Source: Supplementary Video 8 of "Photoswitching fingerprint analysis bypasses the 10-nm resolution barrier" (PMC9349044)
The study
The authors attach fluorescent dyes to DNA origami (folded DNA rectangles) at set distances, image them by single-molecule localization microscopy, and test how the spacing between dyes affects their on/off photoswitching and their localization. There are no cells in this movie.

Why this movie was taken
It is one of a dSTORM set comparing origami with a single Cy5 (reference) or four Cy5 dyes spaced 18, 9, 6 or 3 nm apart. This one shows the 9-nm origami, fixed to a coverslip by biotin-streptavidin-type binding, in thiol photoswitching buffer under continuous red light (about 640 nm, roughly 5 kW/cm²). Single grey-scale panel, widefield: bright spots are Cy5 fluorescence; the four dyes of one origami lie far below the diffraction limit. Recorded at 5 ms per frame for 10 min; the file holds 6000 frames. No clock is printed. Scale bar 2 µm.

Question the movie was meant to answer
How do the Cy5 signals of origami with dyes 9 nm apart behave over the recording, in spot number, brightness and on/off timing?

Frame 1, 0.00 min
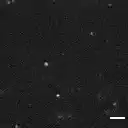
Each emitter here is a folded DNA rectangle tethered to the coverslip and carrying four Cy5 dyes 9 nm apart, so all four blur into a single diffraction-limited spot. Under strong red light an excited Cy5 emits until thiolate intercepts its excited or triplet state; in other work this makes a thiol adduct, a long-lived dark state that heat or light can reverse, unless the dye is destroyed (PMC13197066). At 9 nm, a Cy5 that is on could also pass its excitation to neighbours, including dark ones that still absorb weakly, by resonance energy transfer, which falls steeply with distance. The recording tests whether that coupling changes how often, how brightly and for how long an origami emits, compared with a single dye.

Cy5 is already sparsely emitting: across a field about 17 µm wide, only about ten spots stand out, two of them clearly brightest. Probably most dyes are already in the dark state, though sparse origami would look similar, since silent ones cannot be seen. The unequal brightness may reflect one versus several dyes on together, or a dye on for only part of the exposure; one frame cannot decide. Compression blocks make the faintest spots unreliable.

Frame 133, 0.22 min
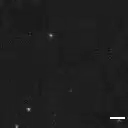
The Cy5 dyes that were on at the start are being shelved into the dark state faster than others return, so the emitting pool shrinks within seconds. Lit sites number about six per sample in the first five seconds, about five in the next five and about three after that, a fall too large for chance. Most of these dyes were probably parked and not bleached, but so early a time cannot show it.

Individual dyes meanwhile blink. Both of the brightest initial emitters are off one second later, and most sites appear in only one sample, so on-periods mostly seem shorter than a second, though the file's time mapping is uncertain. A weak site just above the field centre is an exception, lit in nearly every sample until about 0.2 min.

Going dark is not always permanent. The origami at the lower edge shines at the start, is not seen for about 12 s, and emits again now at the same place. Either the same Cy5 recovered from its dark state or one of its three neighbours took over; they cannot be told apart here. Another, right of the lower centre, brightens at 0.18 min and leaves a faint trace now. Nothing yet isolates an effect of 9-nm spacing.

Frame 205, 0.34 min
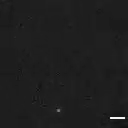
The Cy5 dyes keep cycling between a brief emitting state and a long dark state, and nearly all of them are dark at any one moment. Clear emitters number four or five at 0.24 min, fall to essentially none at 0.28, return to about five at 0.30, and only one is left now. With so few dyes on at once, independent random switching would give swings this large, so neither the lull nor the present low count shows bleaching. The recovery at 0.30 argues that many dyes were only parked, presumably as thiol adducts.

Almost every origami seen emitting is silent at the next sampled moment. The exception, just below the scale bar, is faint at 0.22 min and brighter at 0.24. One dye may have been on for different fractions of the two exposures, or a neighbour may have switched on. At 9 nm, energy transfer between Cy5 dyes should be weak but not zero, and nothing here requires it.

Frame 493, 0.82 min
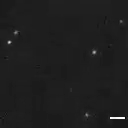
Most Cy5 dyes remain dark, and a changing minority briefly returns to emission. Lit sites swing between none and six, with about six at 0.50 min, none at 0.73 and five now, and average about 2.6 per sample, the same as in the interval before. The early fall has therefore levelled off into a balance between dyes entering and leaving the dark state, with no steady decline.

The emission keeps moving: about fifty origami light up in this half minute, nearly all for one sample at a time. A few already return at the same place after going dark. One left of and below the field centre is lit at 0.38, 0.60 and 0.70 min, and one near the lower edge, right of centre, at 0.35, 0.60 and again now. Most of the others do not repeat, so the silent pool is much larger than the visible set. The two neighbouring emitters near the left edge now are about 1.5 µm apart, so they are separate rectangles.

The faint streak below centre is a weak signal that returns at one fixed place, its shape trimmed by compression. Brightness varies modestly, as one dye lit for part or all of an exposure could produce. Multiple active dyes or energy transfer at 9 nm remain possible, but are not shown.

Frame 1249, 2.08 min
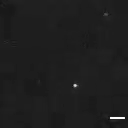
Cy5 keeps switching at a steady rate: the emitting pool is neither growing nor thinning. Lit sites average about 2.9 per sample over this interval, against 2.6 in the one before, and range from none to eight. Completely dark moments, at 1.03, 1.63, 1.72 and 1.92 min for example, are isolated and are followed within seconds by several emitters, four at 1.15 and eight at 1.58. Swings of this size are what independent dyes switching at random would give, so no loss to bleaching is visible yet.

About 140 origami emit at least once here, and roughly a quarter of them return after a dark gap, as recovery from a reversible dark state, or a turn taken by another of the four dyes, would produce. The brightest emitters, at 1.00 and 1.80 min, match or exceed any earlier one, so output when on is undiminished. The bright sites at 1.87 min and now lie about 2 µm apart, so they are different tethered rectangles and not one that moved.

The streak below centre is weakly lit in nearly half of the samples, far more often than any other site. It may be an unusual origami or an impurity that never goes fully dark. Coupling at 9 nm stays untested.

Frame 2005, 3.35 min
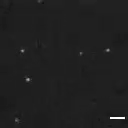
Cy5 dyes keep returning from the dark state at an unchanged rate, averaging about 2.7 lit sites per sample, between none and seven. Emission vanishes at 2.28 min, reaches seven sites at 2.88, sinks to a few faint ones at 3.14, and now comes from five clear sites plus one cut off at the upper edge. A substantial pool of dyes has therefore survived, though slow bleaching could hide beneath these swings.

One origami near the field centre gives a clear bright repeat: it shines at 2.50 min, is dark in every sample for about 25 s, and shines again at 2.92 with similar brightness. Either one Cy5 recovered, probably from a thiol-linked dark state, or another of its four dyes took over. The similar brightness would suit one dye emitting each time, but does not prove it. About a quarter of the roughly 130 origami lit in this interval come back in the same way.

A few origami stay on unusually long. One cut by the lower edge is lit in five samples in a row, from 2.87 to 2.93 min, where most sites last only one. That could be one dye slow to be shelved or quick exchanges among its four dyes, and no effect of 9-nm spacing can be isolated.

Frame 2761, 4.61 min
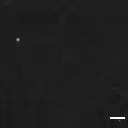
Cy5 is still recovering repeatedly from its dark state, more than four minutes into the exposure. Clear emitters fall from five to two at 3.98 min, number about four plus two faint ones at 4.40, and drop to one now. Most dyes therefore remain parked, and these swings again fit chance better than steady bleaching.

Several origami now return at the same place. One near the upper left emits at 3.56 and 3.98 but not between; another in the lower-left corner shines at 3.35 and again at 4.40. The faint site below centre, probably the earlier streak, becomes a distinct spot at 3.77 and is visible again at 4.40 after a dark sample. This makes a real, repeatedly blinking origami likelier than pure compression residue. Four dyes would give it more chances to reappear, but a long on-period is not excluded.

The lower-left group at 4.40 comprises separate origami, about 1 µm apart, far beyond energy-transfer range, so their joint emission is probably coincidence.

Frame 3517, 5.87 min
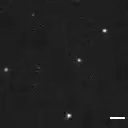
Cy5 goes on exchanging between dark and emitting states, with no sustained lull. Lit sites average about 2.5 per sample, slightly below the previous interval, and range from none, at 5.08 and 5.23 min for example, to eight at 4.98. Five are lit at 5.13, and four bright sites plus a faint one are lit now. The dark moments last only a second or so before new origami switch on, as chance would give, so many dyes have survived, though some could have bleached. The four bright sites are micrometres apart, so their shared timing is probably coincidence.

Some origami return repeatedly. One at the left, below mid-height, shines brightly at 4.92, 5.15 and 5.33 min. The bright upper-right site now was also lit in three samples in a row at about 4.97 min, so after nearly a minute one of its dyes is on again. About a fifth of the 120 or so origami lit here repeat in this way; the rest appear once, which fits short on-periods and a large silent pool.

The brightest emitters are about as bright as earlier ones, so surviving dyes show no obvious loss of output. Unequal brightness does not reveal how many of the four dyes are on, so coupling at 9 nm remains unresolved.

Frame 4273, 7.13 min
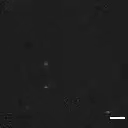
Somewhat fewer Cy5 dyes are emitting, although those that switch on are as bright as before. Lit sites average about 2.1 per sample, the lowest so far against 2.5 to 2.9 earlier, which could mean that some dyes have bleached or settled into longer dark states, though chance is not excluded. The pool is not exhausted: six or seven origami are lit together at 6.62 min and about five at 6.87.

The clearest event is one long emission. An origami just below the field centre is lit in five samples in a row, from 6.55 to 6.62 min, at nearly constant brightness, and is off a second later. Most on-periods here last less than one such step, so this is either a Cy5 that escaped the thiol for about five seconds or rapid hand-over among its four dyes. Its steady, moderate output would suit one dye, but cannot prove it.

The emitters lit at this moment are dim, yet those at 6.20 and 6.53 min are among the brightest of the recording so far, so this is no general dimming. Faint spots here may be dyes on for only part of an exposure. About a fifth of the hundred or so origami lit in this interval return after going dark.

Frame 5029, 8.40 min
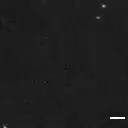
Cy5 emission recovers, to about 2.6 lit sites per sample, and several origami blink repeatedly at the same place. One near the upper right flashes brightly at 7.53, 7.75 and 8.38 min and is dark a second later each time, so these are separate, brief emissions and not one long on-period. One left of centre is lit in several samples around 7.45 min and again at 7.95 and 8.15, and one near the left edge, in the upper part of the field, comes back at 7.73, 7.95 and 8.23. One Cy5 may have recovered repeatedly, or several of the four dyes may have taken turns. Four dyes at one site would favour such repeats, but without the single-dye reference this says nothing specific about coupling at 9 nm.

Lit sites range from none, for three samples running at about 7.18 min, to seven at 7.95. Bright emitters appear from 7.22 min on, so surviving dyes have not obviously dimmed. Two other origami stay lit for three samples in a row, so on-periods of a few seconds occur but remain rare. More than eight minutes in, many Cy5 dyes remain recoverable, and the rebound suggests that much of the preceding dip was chance, though slow bleaching could still hide beneath these swings.

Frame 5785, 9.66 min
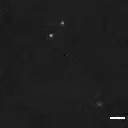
The emitting pool of Cy5 is a little smaller than before, but dyes still recover from the dark state near the end of the recording. Lit sites average about 2.2 per sample, down from 2.6, and range from none to eight. Dark moments, at 8.58, 8.80 and 9.20 min for example, last about a second: three origami are lit at 8.62, and eight at 8.87. A slow loss of dyes to bleaching, or to longer dark states, would fit the lower average, but it is gradual and chance is not excluded.

The origami that switch on are still bright, at 9.35 min for instance, so if anything falls it is the number of active dyes and not the output of each. About a fifth of the hundred or so origami lit here return after going dark. One below centre, near the lower edge, is lit at 8.50, 8.72 and 8.98 min, and one left of centre at 8.42, 8.87 and 9.52. The bright upper-right site seen at 8.38 stays silent in every sample, its dyes either parked or destroyed.

The two bright origami lit now lie about 2 µm apart, too far to interact. Whether 9-nm spacing alters switching needs the single-Cy5 reference.

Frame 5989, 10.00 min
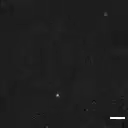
Cy5 dyes are still returning from the dark state as the recording ends, a few at a time. Lit sites average about two per sample in these last 20 s, between none and four, much as in the preceding minute, so the pool is somewhat thinner than early on but far from exhausted. Now one origami is bright, one is dim near the upper right, and one is cut off at the lower edge.

The bright one is an old acquaintance: it was among the two brightest at the very start and flashed again at 0.68, 2.53, 6.93 and 9.12 min, at the same place each time. At least one of its dyes has therefore survived ten minutes of strong light, and the rectangle has not moved. Two others return within this interval, one at the upper edge at 9.68 and 9.88 min and one near the centre at 9.78 and 9.88.

Most sites still last a single one-second sample, so most on-periods are probably shorter than that. Bright emitters at 9.87 and 9.90 min show that surviving dyes still emit strongly. Some bleaching is likely behind the lower count, though chance remains possible, and these frames alone do not show whether 9-nm spacing alters switching.

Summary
Each origami carries four Cy5 dyes 9 nm apart, seen as one spot. Under strong red light a Cy5 emits briefly, then is shelved in a dark state that in other work is a thiol adduct (PMC13197066), from which it may return or be lost to bleaching. About ten origami emit in the first frame, and lit sites fall from about six to three per sample within ten seconds. A near-steady balance follows: none to eight sites are lit at any moment, with a spread that independent random switching predicts, so dark moments and clusters need no special cause. Over the rest of the recording the average falls by about a quarter, which suggests slow loss of dyes. Emission passes among more than 300 sites, most lit for only a single one-second sample at a time. Of 47 sites lit in the first 13 s, 39 emit again after 5 min, so most of the early fall was parking and not destruction.

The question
This movie answers it largely, once set beside the others of the set. Spot number drops about twofold in ten seconds, then declines slowly, from about 2.8 to 2.1 per sample. Brightness is uneven, with at most a slight dip of the brightest spots in the last minute. On-periods are mostly under a second: a lit site is lit again one second later in about 8% of cases, against 4% for single Cy5, 11% at 18 nm, and 27% and 18% at 6 and 3 nm. Silent periods last seconds to minutes. Sites were seen lit about 4.6 times each, like the 4.3 at 18 nm and well above the 1.7 for single Cy5, as four dyes per origami should give. In these measures 9 nm behaves mostly like well-separated dyes. True on- and off-times cannot be measured, because the frames are sparse samples and the file's time mapping is uncertain.

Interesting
1. The opening burst grows as the dyes come closer. The first ten seconds hold about 2 times the rate of the following minute and a half at 9 nm, 5 times at 6 nm and over 20 times at 3 nm, with little or none at 18 nm or for the few single-dye spots. Other work reports a steeper early rise of localizations at shorter distances, and explains it by energy transfer from an emitting Cy5 to a neighbour in the dark state, which returns it to emission (PMC13197066). The 9-nm burst may be a weak form of this. I am confident of the drop but only moderately of the cause, as sample density and the moment recording began may differ. Recording from the first laser exposure, with equal numbers of origami, would test it.

2. A few origami stay on for seconds. One just below centre is lit in five samples in a row at about 6.6 min at steady brightness, and one at the lower edge at about 2.9 min. One dye may have escaped the thiol for longer, or the four may have relayed. Confidence is low. Counting photons per 5-ms frame would separate one steady level from several steps.

3. One weak site below centre is faintly lit in about a third of all samples, and less often in the second half. It may be an impurity or an origami whose dyes sit in an unusual setting. Compression makes this uncertain; the raw data and its emission spectrum would decide.

